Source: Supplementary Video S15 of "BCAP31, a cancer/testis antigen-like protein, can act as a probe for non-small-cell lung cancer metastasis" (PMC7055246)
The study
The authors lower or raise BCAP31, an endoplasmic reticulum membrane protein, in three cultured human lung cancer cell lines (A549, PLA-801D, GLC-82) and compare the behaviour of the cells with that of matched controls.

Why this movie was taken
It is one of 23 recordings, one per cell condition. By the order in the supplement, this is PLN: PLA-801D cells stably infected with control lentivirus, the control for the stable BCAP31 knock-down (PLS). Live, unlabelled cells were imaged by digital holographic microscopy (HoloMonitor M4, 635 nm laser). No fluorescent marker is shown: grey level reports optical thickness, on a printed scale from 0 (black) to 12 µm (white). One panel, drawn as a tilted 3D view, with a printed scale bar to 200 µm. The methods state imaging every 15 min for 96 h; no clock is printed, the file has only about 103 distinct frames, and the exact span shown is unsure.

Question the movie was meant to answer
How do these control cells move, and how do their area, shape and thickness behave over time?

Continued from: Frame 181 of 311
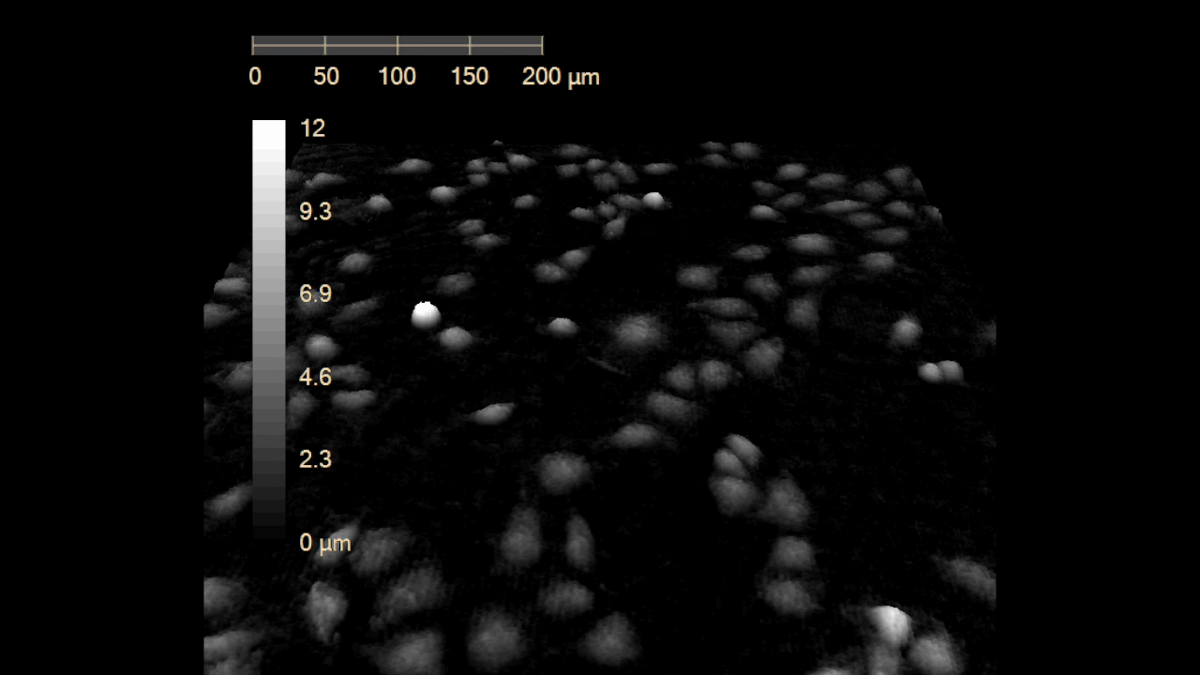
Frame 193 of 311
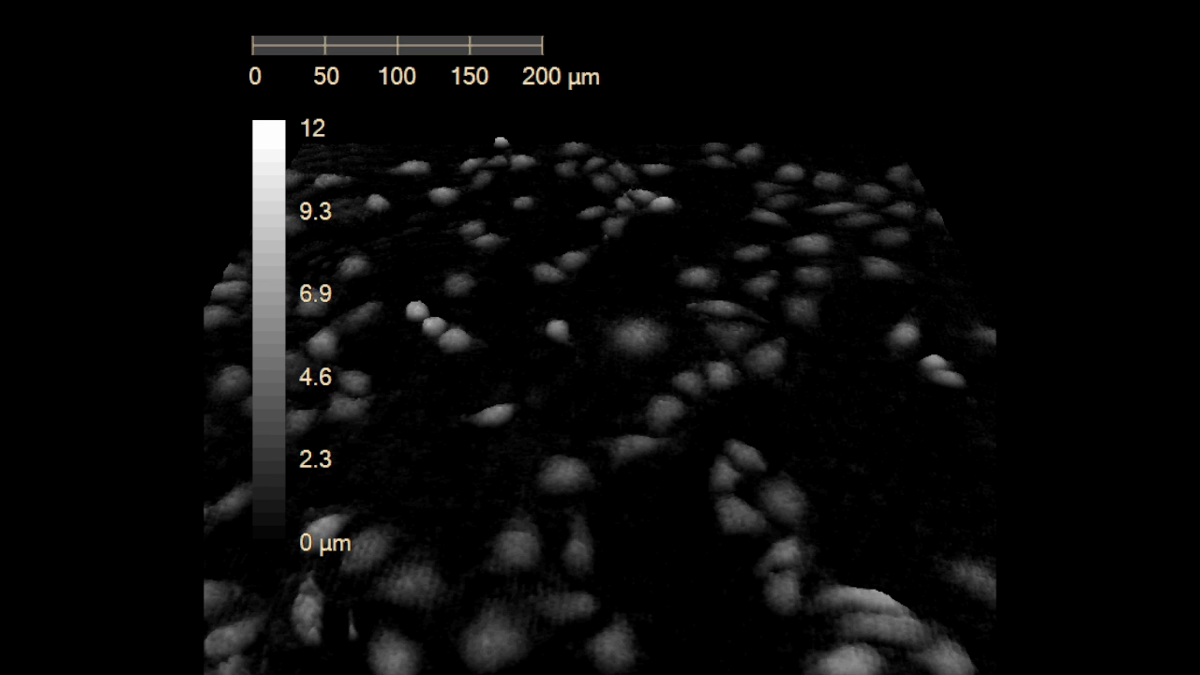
Mitosis is confirmed in one of the two suspected entries and left open in the other. The mid-field sphere splits into two touching, still thick daughters, which soon dim and line up with a neighbour, consistent with falling cortical tension and renewed adhesion. The near-edge cell instead loses its peak height and broadens into a long, low bar stacked against its neighbours. Spreading after a contraction would explain this, but an extra band beside it means an obscured division cannot be excluded. At the farthest edge, a low cell rounds abruptly and stays bright, perhaps entering mitosis. The older lone pair at the side, still compact long after its division, pivots around its contact, and one sister lengthens before the other.

In the chain behind the near-edge group, cells draw in their thin margins. A gap opens at the centre of the four-cell cluster formed when the trio's head cell divided, while the pair beside it narrows, thickens slightly and shows a sharper boundary. Actomyosin contraction with local release of adhesions probably drives this, since none of these cells becomes a sphere.

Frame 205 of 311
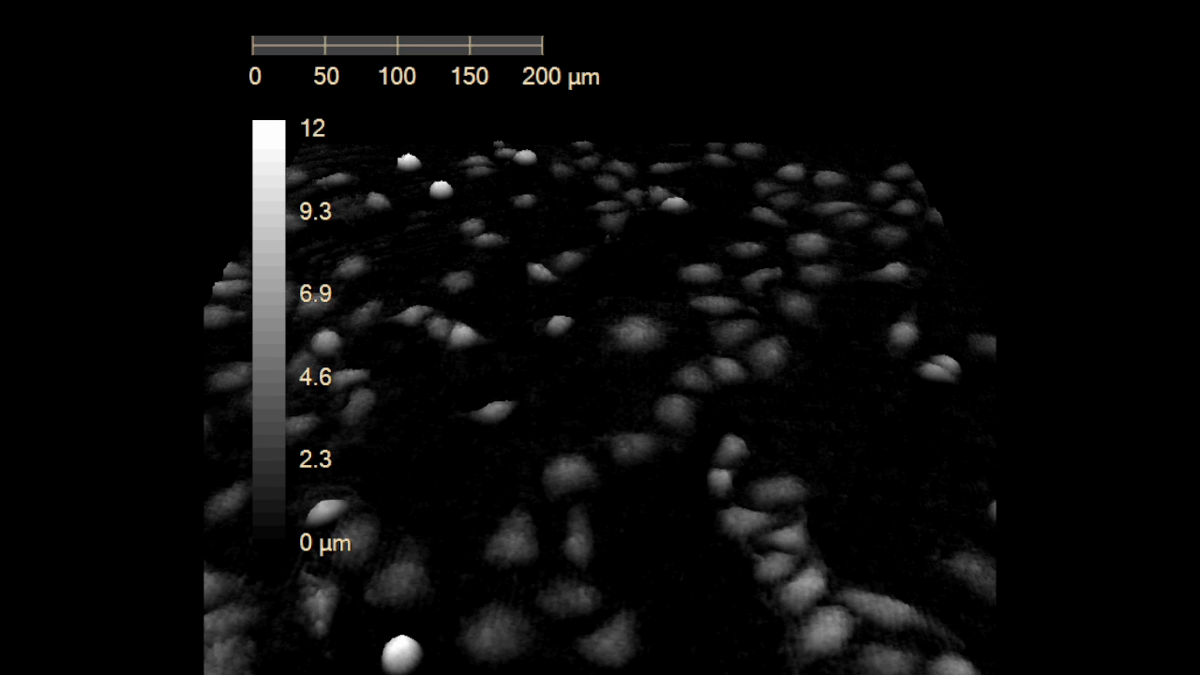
Several cells appear to enter mitosis in a new wave, while the near-side groups join into one chain. A low, spread near-edge cell thickens to a compact dome, then to a sphere near 12 µm. Two separate far-field cells go from moderate domes to equally bright spheres almost at once, and a third beyond them brightens. Isolated rounding at this speed fits mitotic entry, as earlier divisions showed, but none has split. The cell rounded at the farthest edge has dimmed; whether it divided or respread cannot be resolved there.

In the chain, a thick cell appears between the pair and the near-edge stack, then lowers and elongates, bridging them. It is probably a stack member that contracted, released its adhesions and crawled up. The pair presses against the four-cell cluster, whose outer cell flattens to a low oval. Contacts therefore form as readily as they break.

Among the recent mid-field daughters and their neighbour, one end cell flattens into a taper, while the far-side pair pivots and stays compact.

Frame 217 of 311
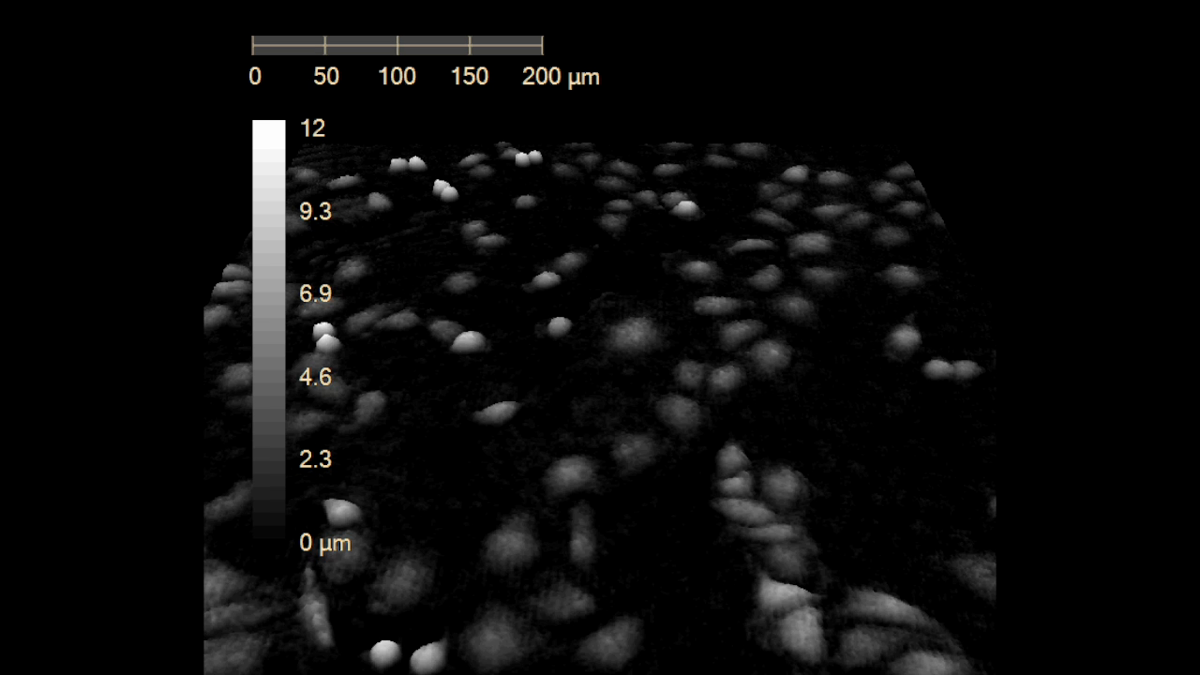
The whole mitotic wave resolves into divisions, and a further cell joins it: five cells split in separate parts of the culture. The near-edge sphere and one far-field sphere divide first. The other two far-field cells follow, confirming that all four had entered mitosis. A mid-field dome near the field edge opposite the chain brightens to a sphere and then splits. These close but staggered timings fit independent cell cycles, with chance overlap. The near-edge daughters first touch, then separate by a clear gap while still thick; one has a slight corner, perhaps renewed adhesion pulling it away from its sister.

The chain compacts. Its leading pair closes onto the cells behind, two of which flatten into narrow bands across it, while a larger near-edge cell sharpens into a wedge. Probably crowding and neighbours' traction reshape these cells as contacts tighten. The slow far-side sisters pivot from overlapping to end-to-end but barely flatten, so delayed respreading does not stop them moving.

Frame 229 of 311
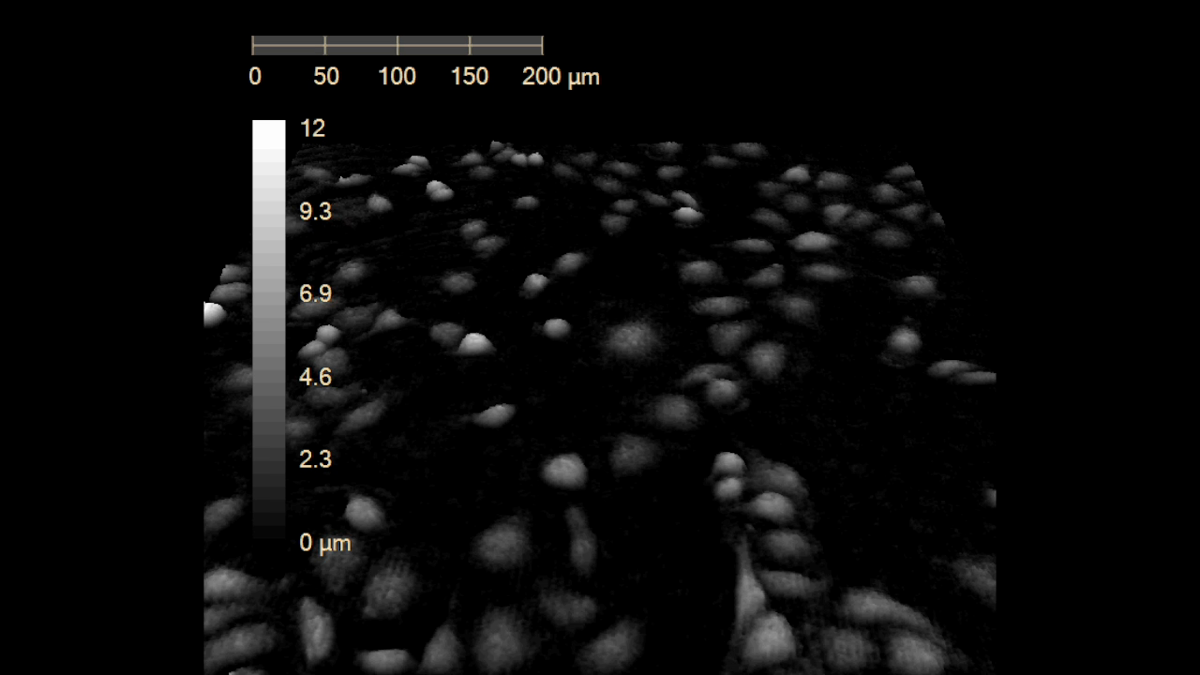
The divisions of the last wave give way to respreading, and every pair from it loses height. The near-edge sisters change most: they dim within a few recorded images, then one becomes a low bar and the other a wedge drawn out to a thin point, which supports the idea that the earlier corner marked renewed adhesion. The slow far-side sisters finally flatten into low, elongated cells, so their respreading was delayed rather than blocked.

The chain loosens. Its leading pair contracts into two thicker, compact cells and parts from those behind, whose narrow bands relax into ovals. Compression by neighbours would explain such reversible flattening. Beside them, the large wedge-shaped cell extends a long taper along the chain's newly exposed flank, probably a protrusion onto freed substrate, though tension on a retained adhesion could also draw it out.

A mid-field dome has become compact and thicker, and a very bright, rounded cell appears at the side edge. Either may be entering mitosis; neither has divided.

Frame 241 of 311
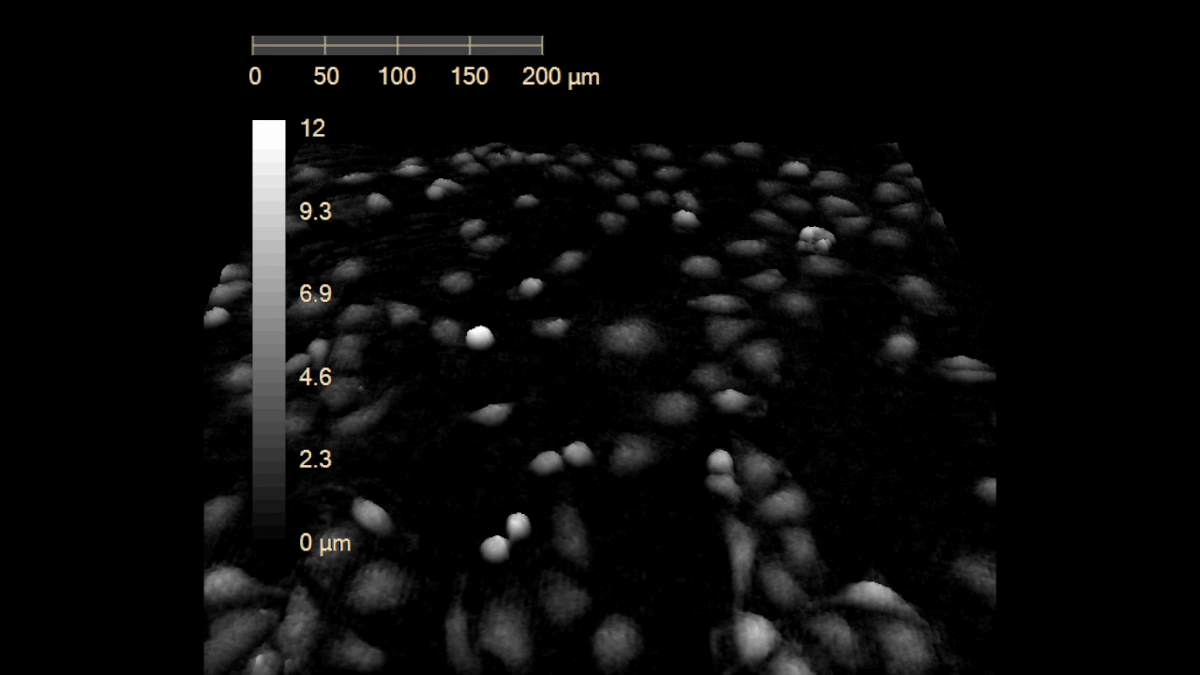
Another cluster of mitoses runs through the culture, with two cells completing division. The compact mid-field dome noted earlier becomes a sphere near 12 µm, confirming mitotic entry. A low, spread cell on its near side goes straight to an equally bright sphere. Both then split: the dome's daughters are already dimmer, while the other pair stays thick and touching. A third sphere, farther back, has not divided. A far-group cell also rounds, then breaks into several lobes. That could be cytokinesis with cortical blebbing, a multipolar division or apoptotic blebbing; later frames must decide. The bright side-edge cell has dimmed, but no division is visible there.

Along the chain, the wedge-shaped cell reverses its taper: it narrows to a band, then its thicker body lies forward with a thin tail trailing toward the near edge. This favours its earlier taper being a leading protrusion that gripped the substrate, with actomyosin contraction probably then drawing the body forward.

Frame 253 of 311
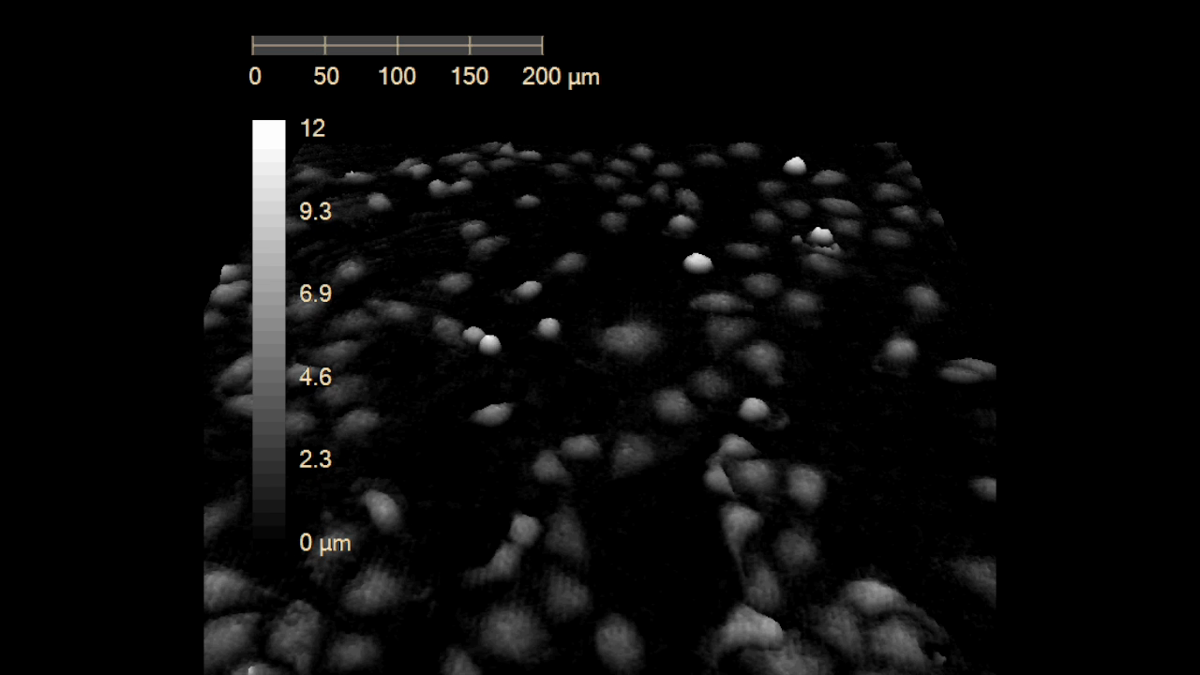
Mitosis and respreading continue side by side. The third sphere divides, confirming it had entered mitosis, and its daughters remain thick and touching. The last two daughter pairs have already dimmed and drawn out angular or tapered edges, so their adhesions are probably rebuilding. Farther back, two domes round to near 12 µm, likely entering mitosis, though neither has split. Two mid-field cells also become compact, one leaving a thin fringe beside it; contraction or early mitotic rounding could explain either.

The lobed far-group cell does not resolve into two clean daughters. It first separates into a tall body flanked by lower rounded ones, then shows one bright core with small lobes and a low, ragged rim. More than two products argue against ordinary cytokinesis; a multipolar division or apoptotic blebbing could give them.

Along the chain, the wedge-shaped cell broadens its front while its tail thins behind it, supporting directed crawling with slow rear release. Ahead, the leading pair loses its rounded form and moulds against a neighbour. The thick near-edge cell spreads into a low wedge without visibly dividing.

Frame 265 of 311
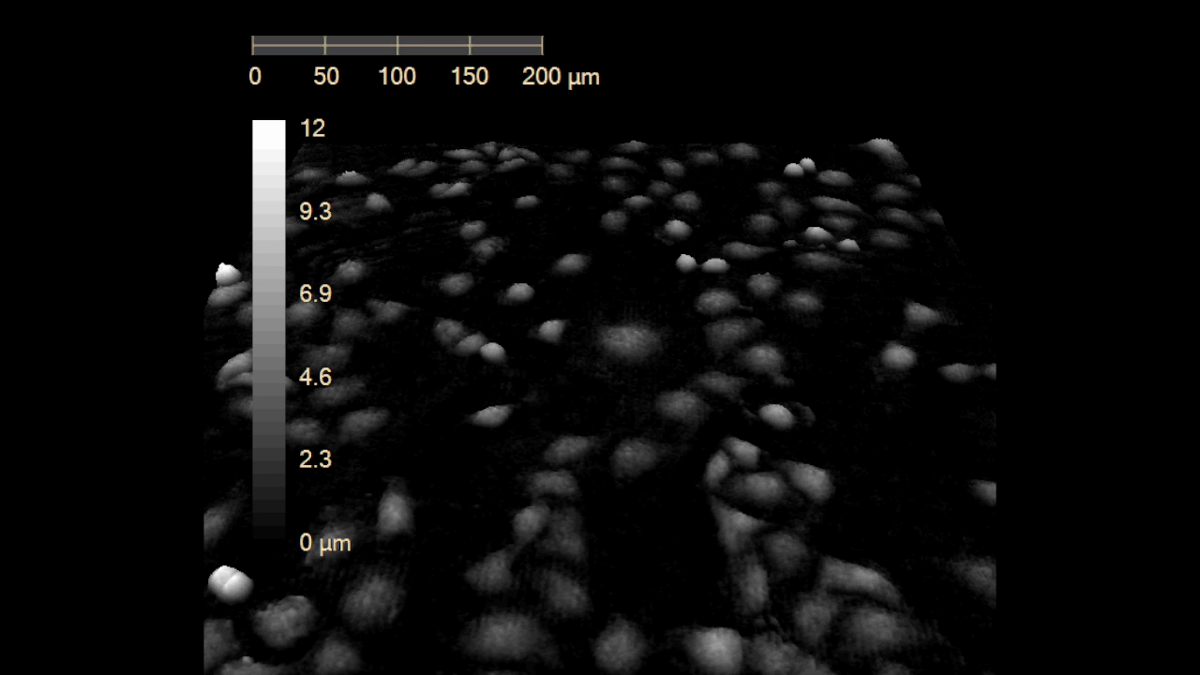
Mitosis still runs in parallel with respreading. The two bright domes farther back both split, confirming mitotic entry; the nearer pair divides first and its daughters soon stand apart. Near the side edge, a low foreground cell rounds abruptly to near 12 µm and now shows a cleft, probably cytokinesis beginning. Another side-edge cell has just brightened, but has not divided. The third sphere's daughters dim, one flattening before its sister.

The lobed far-group cell resolves into two larger, dimmer bodies and a small fragment. Bodies that settle and spread, rather than breaking up further, make a multipolar or uneven division more likely than apoptosis, although the products' survival is unknown.

The fringed mid-field cell lowers to an oval, with thin margins on both sides, so contraction followed by renewed lamella extension fits better than mitosis. In the chain, the crawling wedge broadens against its neighbours as its thin tail loses definition, probably through rear retraction, while the near-edge wedge contracts into a compact, thicker shape.

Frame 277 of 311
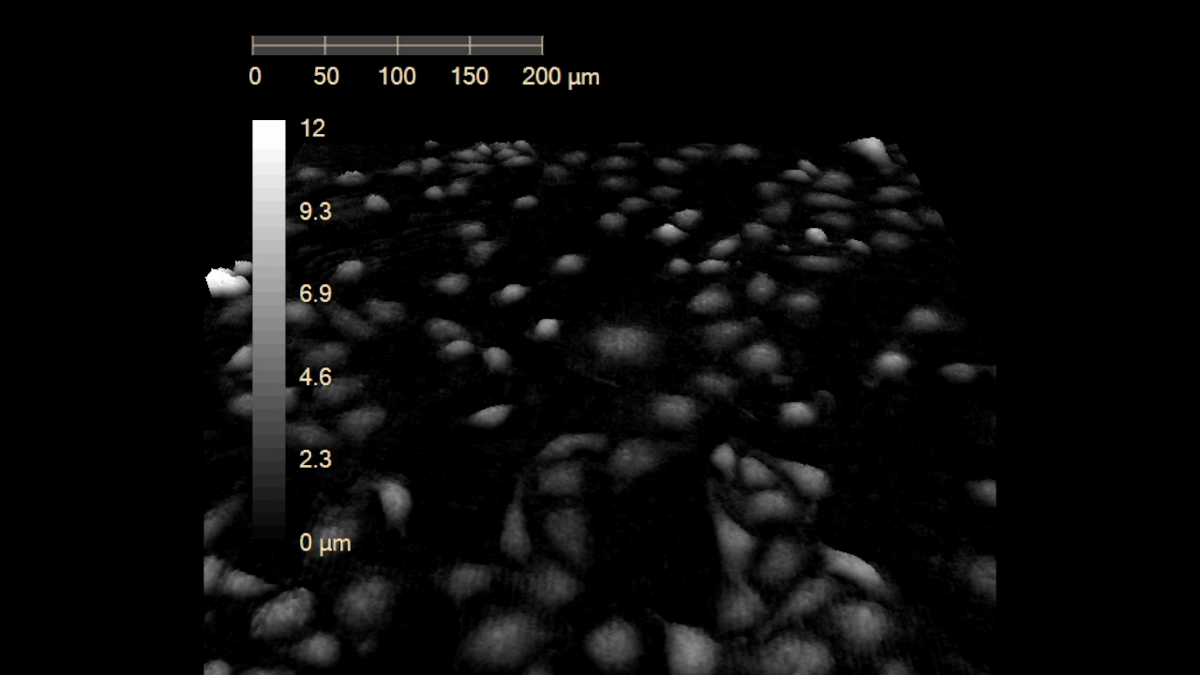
Mitosis finishes in the foreground, and recent daughters re-adhere. The cleft cell separates into two spheres, then both lie low and elongated at the side edge, so cytokinesis and respreading follow quickly. The far and mid-field pairs from the last note also dim. Of the lobed far-group cell's two larger bodies, one flattens while the other stays thick, which further supports an uneven division over apoptosis. The brightened side-edge cell becomes a broad, ragged mass near 12 µm; division or blebbing could explain this, but the field edge cuts it off.

Interphase cells polarise. The fringed mid-field cell shifts toward one margin and loses the opposite one, so its lamella extension probably became directed crawling. The lone foreground dome draws into a compact crescent with tapered ends, while a nearby group cell narrows into a spindle with a long process. In the chain, the crawling wedge sharpens into a long taper toward the leading cells, probably adhesion-anchored tension, and an outer cell contracts into a thicker, narrow bar.

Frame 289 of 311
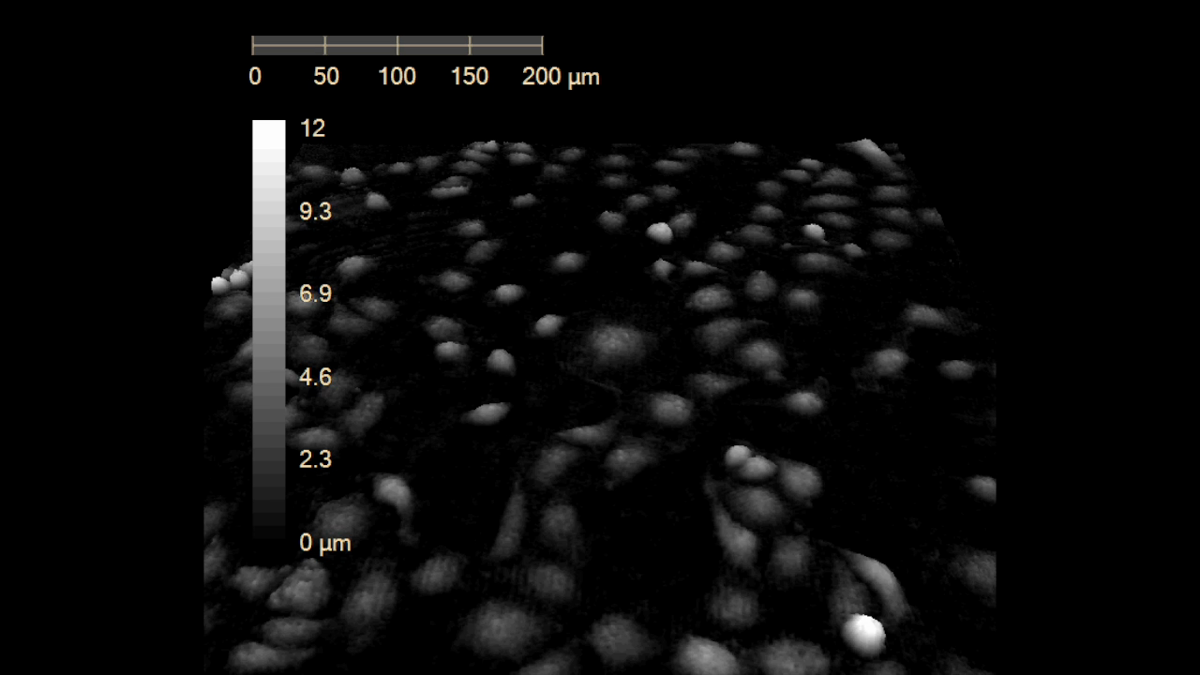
Contacts in the chain give way as its cells contract, and another cell enters mitosis. The crawling wedge shortens and parts from the cell behind it but keeps its forward taper, consistent with rear release while the front stays anchored. Ahead, the leading pair thickens into two compact, touching bodies, and their outer neighbour pulls in its long taper and rounds into a dome. None becomes a full sphere, so contraction is the likelier reading. At the near edge a broad dome first tightens, then rises to a sphere near 12 µm, while the bar-shaped cell beside it stretches and bends past it. This fits mitotic rounding, but it has not divided. A far-field cell also rounds and brightens.

The ragged side-edge mass resolves into small, rounded bodies, favouring division, though blebbing remains possible. The lobed cell's thick product still has not flattened.

Elsewhere, the fringed cell advances over its remaining margin, supporting directed crawling. The crescent cell leaves a curved tail behind its thicker body, probably rear adhesion releasing slowly.

